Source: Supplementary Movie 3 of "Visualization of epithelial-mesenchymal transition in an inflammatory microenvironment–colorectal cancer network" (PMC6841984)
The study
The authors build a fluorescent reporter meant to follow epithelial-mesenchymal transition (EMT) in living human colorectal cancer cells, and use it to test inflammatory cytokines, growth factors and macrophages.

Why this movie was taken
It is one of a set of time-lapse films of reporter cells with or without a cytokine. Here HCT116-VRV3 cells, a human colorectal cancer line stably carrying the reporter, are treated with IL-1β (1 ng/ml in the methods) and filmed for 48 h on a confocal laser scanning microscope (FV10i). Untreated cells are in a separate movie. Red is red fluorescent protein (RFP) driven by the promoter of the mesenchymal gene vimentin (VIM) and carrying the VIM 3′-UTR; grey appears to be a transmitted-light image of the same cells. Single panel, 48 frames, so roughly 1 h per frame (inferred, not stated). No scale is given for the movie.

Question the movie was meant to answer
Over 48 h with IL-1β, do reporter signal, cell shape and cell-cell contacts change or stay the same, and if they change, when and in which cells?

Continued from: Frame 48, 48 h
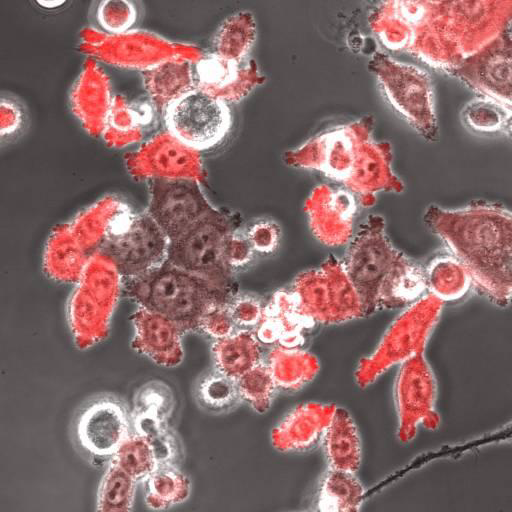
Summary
HCT116 cells are cancer cells that make epithelial contacts yet can spread and move. RFP follows VIM promoter output, filtered through the 3′-UTR, and reports the past hours because the protein persists. At 0 h about ten cells form a compact island, with one positive cell and most others faint. That cell brightens about 3.5-fold by 6 h as the island loosens, and by 12 h the island is in small groups, as cells elongate, move and divide. From 12 to 26 h several spread cells brighten without dividing, at different times, which shows new reporter output; inheritance then passes RFP to daughters. Mitotic waves near 23–29 h and 40–43 h involve bright and faint cells alike. Daughters re-spread and rejoin, so a mixed cluster forms by 35 h, opens by 43 h and partly rebuilds. By 48 h bright cells border a joined, faint sheet, and one cell fragments as in apoptosis. Cells thus move repeatedly between adhesive, elongated and rounded forms.

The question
Yes, all three change. Reporter signal rises from the first hours in one cell, most convincingly from 12 to 26 h in undivided, spread cells, and very late and weakly, between about 33 and 45 h, in a line that had been dark. Only a few cells, including the large cell, stay at background. Some later jumps are mixed with inheritance, rounding, focus and cells entering the field. Shape and contacts change from 6 h, but reversibly: spindles at 22 h and 31 h later round or divide, and contacts return at 35 h and 48 h. Bright cells adhere and faint cells elongate, so the three readouts are only loosely linked. Untreated cells behave differently: they divide too, and gaps open for a time, but the island closes again and grows as one sheet, with only about 2% of cell area clearly positive at 48 h, against about half here. The TNF-α movie resembles this one, with scattering and rising RFP. This supports an IL-1β effect in the form of partial, uneven plasticity, not complete EMT. It rests on one field per condition, and equal display settings are assumed.

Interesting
Response time seems to run in families. Two cells that are probably sisters from a division at 3 h rise steeply together from 12 to 18 h on either side of another sister pair that hardly changes until later. A third line, probably from one dark cell that divided near 26 h, climbs slowly through its next divisions to about the level the brightest cell had at 0 h. Yet one sister pair diverges after 20 h, so the state is not fixed. This could reflect a heritable chromatin or signalling state, or reporter silencing or copy number. I am fairly sure of the pattern, not its cause. Lineage tracking with a constitutive second reporter, endogenous vimentin staining and sorted clones would test it.

One reporter-dark cell stays spherical from about 26 to 48 h while most neighbours divide within hours of rounding. It may be arrested in mitosis, or dying or dead. I am confident it persists, unsure of its state. A histone marker, phospho-histone H3 and a viability dye would distinguish these.

Two very large cells move with almost no RFP. One, apparently binucleate, leaves a long tail that outlasts its departure and that other cells touch. The other is round at 29 h, 33 h and again from 45 h, with spreading between and no visible division; the last sphere is most likely the same cell. Both may be polyploid, perhaps after failed divisions, and the tail could guide neighbours; the first is likely, the second speculative. DNA-content measurement, membrane labelling and laser cutting of the tail would test these.

